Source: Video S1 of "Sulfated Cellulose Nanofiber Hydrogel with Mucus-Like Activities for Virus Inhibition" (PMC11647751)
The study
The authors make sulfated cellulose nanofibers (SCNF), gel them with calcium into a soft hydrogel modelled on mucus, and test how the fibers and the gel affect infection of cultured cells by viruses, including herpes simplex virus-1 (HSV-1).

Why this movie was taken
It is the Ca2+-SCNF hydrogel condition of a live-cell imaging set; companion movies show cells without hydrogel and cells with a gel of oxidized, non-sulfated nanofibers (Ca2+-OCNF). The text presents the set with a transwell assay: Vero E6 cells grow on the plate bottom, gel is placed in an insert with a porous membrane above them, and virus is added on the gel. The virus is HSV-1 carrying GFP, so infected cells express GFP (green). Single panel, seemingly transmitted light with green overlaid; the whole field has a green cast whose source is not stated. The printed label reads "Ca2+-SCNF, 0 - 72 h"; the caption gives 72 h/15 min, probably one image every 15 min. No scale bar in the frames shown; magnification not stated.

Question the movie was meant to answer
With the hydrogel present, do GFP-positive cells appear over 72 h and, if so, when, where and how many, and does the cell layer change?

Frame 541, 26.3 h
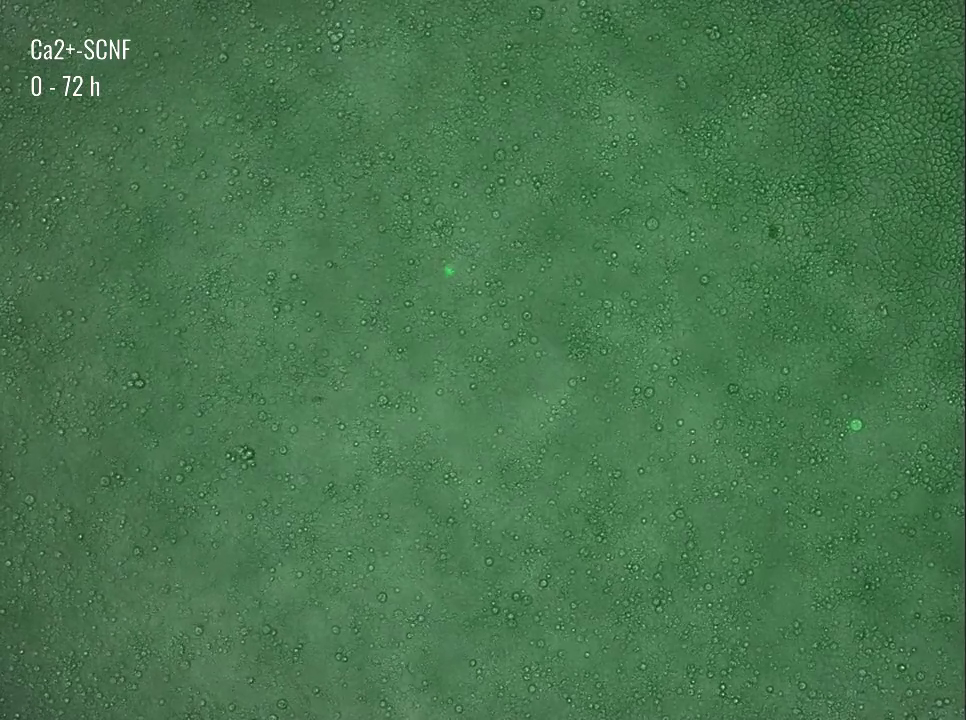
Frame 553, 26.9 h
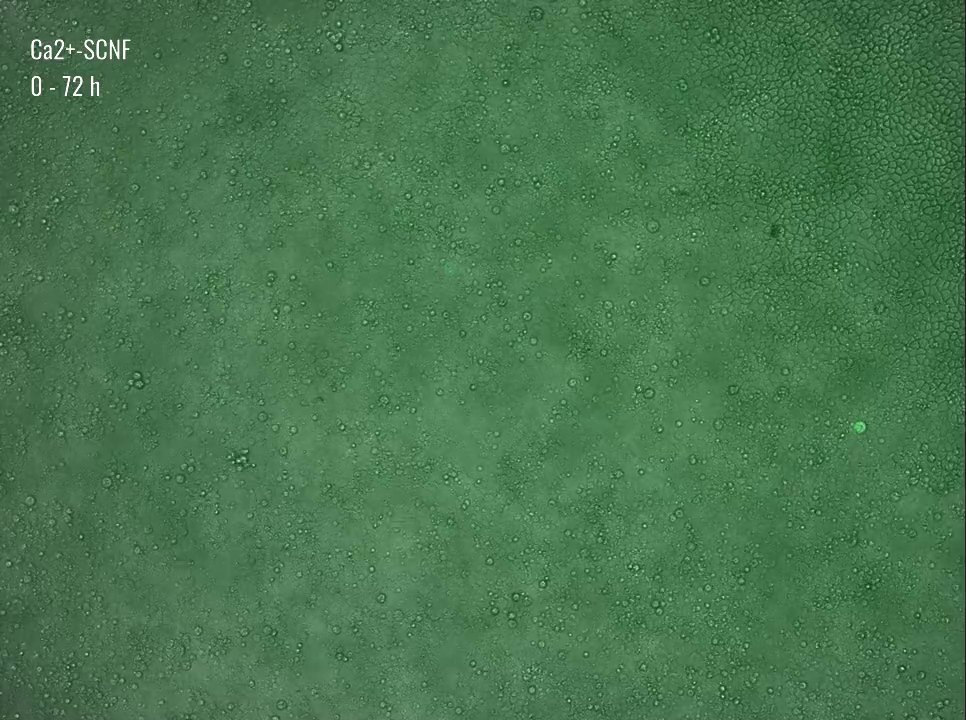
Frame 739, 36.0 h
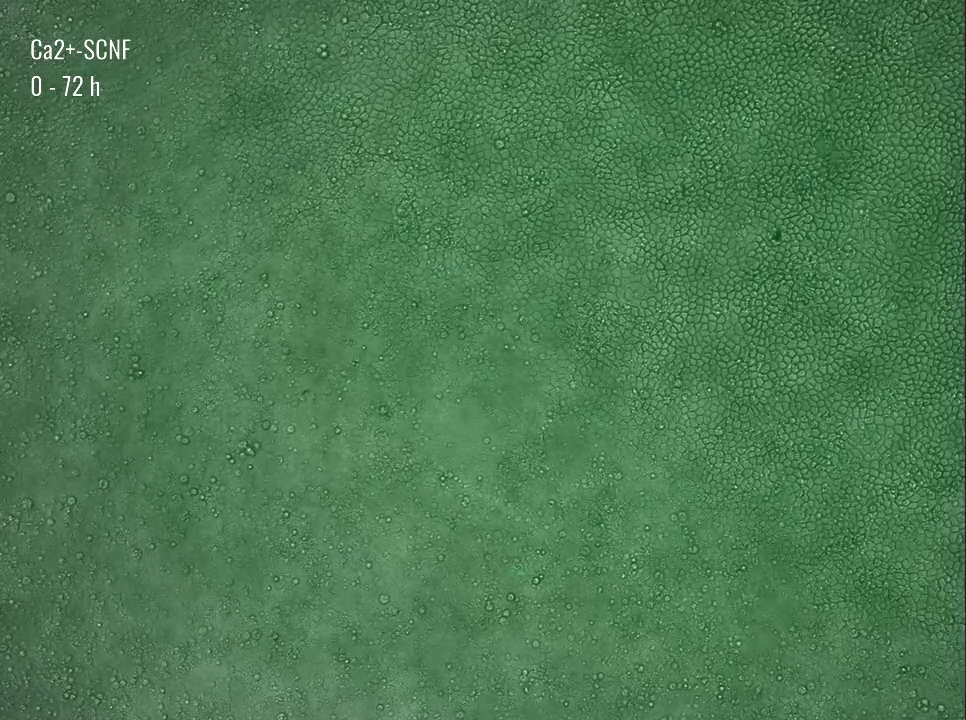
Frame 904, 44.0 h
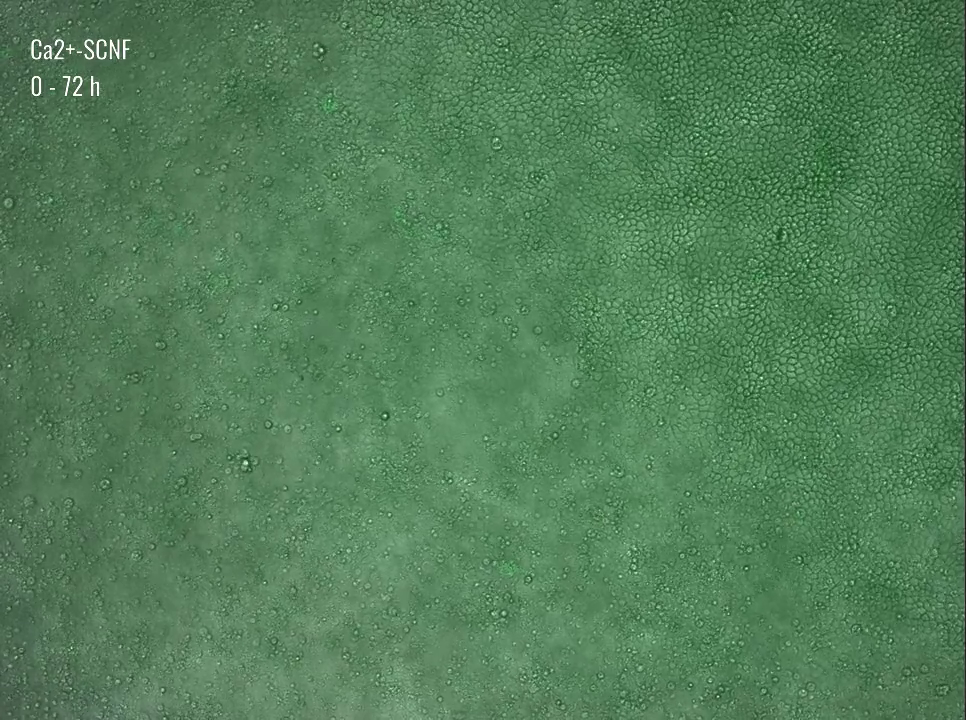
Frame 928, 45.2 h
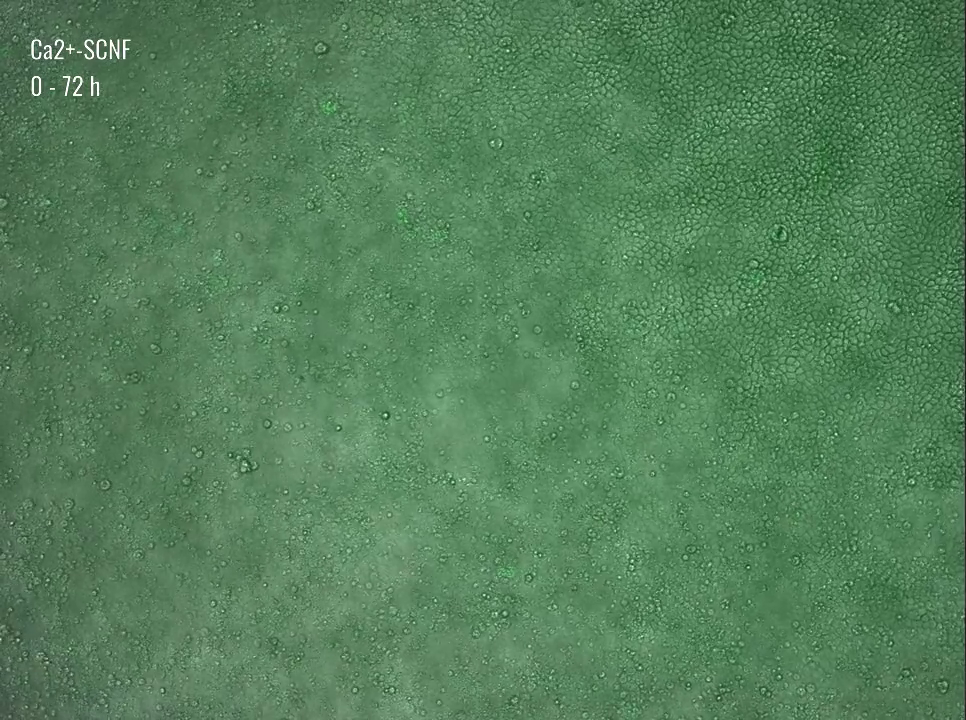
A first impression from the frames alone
Two second-wave sites lie at nearly the same direction and distance from the two lysed cells, as in a comet of carried virus. Seen: measured roughly on the contact sheets, the upper-left patch lies up and left of the dead central cell, and the right-hand patch lies up and left of the dead right-hand cell. Both are about one fifth of the field width away at almost the same angle. The spotted cluster lies between the central cell and the upper-left patch, close to that line. Known: HSV released into liquid medium can be carried by convection and form comet-shaped secondary infections. Inference: the missing local spread may mean progeny were swept along a common flow, not that none were made. With about ten sites, chance alignment is quite possible. The low-centre and lower-left sites do not fit the pattern.

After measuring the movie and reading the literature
Matching offsets of infected sites: probably coincidence
Two late virus-infected patches lie at almost the same distance and direction from two early infected cells that vanished, but the third early cell has no matching patch, neither companion movie shows a shared direction, and chance alone gives such a match in roughly 4 to 17 of 100 trials, so a common current is not shown.

First, what could not be tested: nothing in these files traces or blocks fluid flow, and there is one field of one gel well. Chance is therefore the better-supported reading, not a demonstrated one.

Seen. In the mucus-like gel movie two isolated cells turn green by about 10 h and are lost at 26.6 h and 30.7 h with no plaque around them. Dim green patches appear elsewhere. One patch lies up and left of each lost cell, 204 px at 126 degrees and 185 px at 125 degrees, a mismatch of about 20 px. Image drift is under 3 px. The reader's geometry is right for 2 of 3 early cells. The third, lost at about 9 h, has no late site within 60 px of its predicted place.

Tests of carriage. Randomised positions give as good a match in 4-6% of trials under tight limits, 6-8% up to 300 px, 9-17% at any length, and more often with end-of-movie sites. The pair was chosen after it was seen, so this is weak evidence for a shared current. Neither of 2 companion movies shows a shared direction above chance, though the OCNF test has little power.

Timing is mixed. Faint colour is refreshed only now and then in this file. Even so, 3 of about 11 late sites are green in the image in which the central cell is lost, so they were not seeded by either loss. The right patch shows a faint step in the image in which the right cell is lost; the step sits 1 px from the later patch, but only 6 of 41 such steps in the field became sites. As GFP needs hours to show (nothing at 5.9 h, 4 dots at 8.8 h in the control), this one event argues against seeding by that loss. Against my reading, the upper-left patch itself rises at 37-38 h, about 10.5 h after the central cell's loss, as seeding by that loss would allow.

Loss without a local plaque is not special to this gel: 2 of 12 early cells in the control and 13 of 37 in OCNF leave no green nearby at 36 h, against 2 of 2 here. Published variation in progeny per HSV-1-infected cell could explain it (PMC6570482); this is untested here.

The paper's text passages, Figs 2 and 4 and the supplement do not discuss site positions. Convective comets are known (PMC4587671). Estimates: chance 65%, release by living cells with carriage 15%, comet on cell loss 10%, other 10%. Separately, green cells appear at 7-10 h, before the 20 h in the text.

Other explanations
1. Comet from virus freed when the cells were lost, about 10%. For: two matching vectors; upper-left timing fits. Against: right patch probably already green at C2's loss (1 event); C0 fails; 0 of 2 companion movies.

2. Virus released by C1 and C2 while alive (green from 8-10 h) and carried, about 15%. For: fits all onset times; cell-free spread and convective comets are known. Against: no tail, C0 fails, no flow measured.

3. Other or undetermined causes, about 10%, including partial shared seeding through the membrane. Display auto-scaling was tested and not supported: existing sites and C2 do not step up when C1 or C2 disappears. Codec stepping distorts onset times, not the existence of the two patches, which persist and brighten.

Missing local spread is not evidence for a current: at 36 h no green remains within 40 px for 2 of 12 early cells in the control and 13 of 37 in OCNF, against 2 of 2 here; some of the 37 are dim detections. Cause untested; HSV-1 cells vary in progeny yield (PMC6570482), or the cells may be loose.

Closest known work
Nearest: PMC4587671 (opened at passages). In liquid medium, cell-free virus makes comet plaques through convective micro-currents; shown for vaccinia IHD-J, HSV-1-GFP used but data not shown. Same mechanism and GFP readout; differs in having continuous comets. Left as new if carriage were proven: only one detached satellite per source under a gel insert.
PMC4863613 (opened at passages): simulated advection of 0.1-10 um/s gives adenovirus comets. Different virus, no two-source match.
PMC8704881 (opened at passages): HSV-1 cell-free release may infect distant cells; possibility only.
PMC6570482 (opened at passages): most HSV-1-infected cells give no or few progeny; no spatial analysis.

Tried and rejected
- Display auto-scaling: no step in existing sites or C2.
- Stage drift: under 3 px mean.
- Motion as a flow proxy: blocks drift about 3 px left, mostly incoherent (resultant 0.46), not up-left; C1 moved (-9,-1), C2 (+8,+17). Weak: attached bodies do not trace flow.
- Shared vectors in companions: none above chance.
- My own timing argument: a check weakened it for the upper-left patch (faint step is 15 px away; true rise at 37 h) and showed only 6 of 41 faint steps lead to sites. I lowered chance from about 80% to about 65%.
- Failed runs: a check returned nothing (rerun as 13); a check stopped on a missing frame (C2 measured in 17); a check was cut off (rerun as 22).

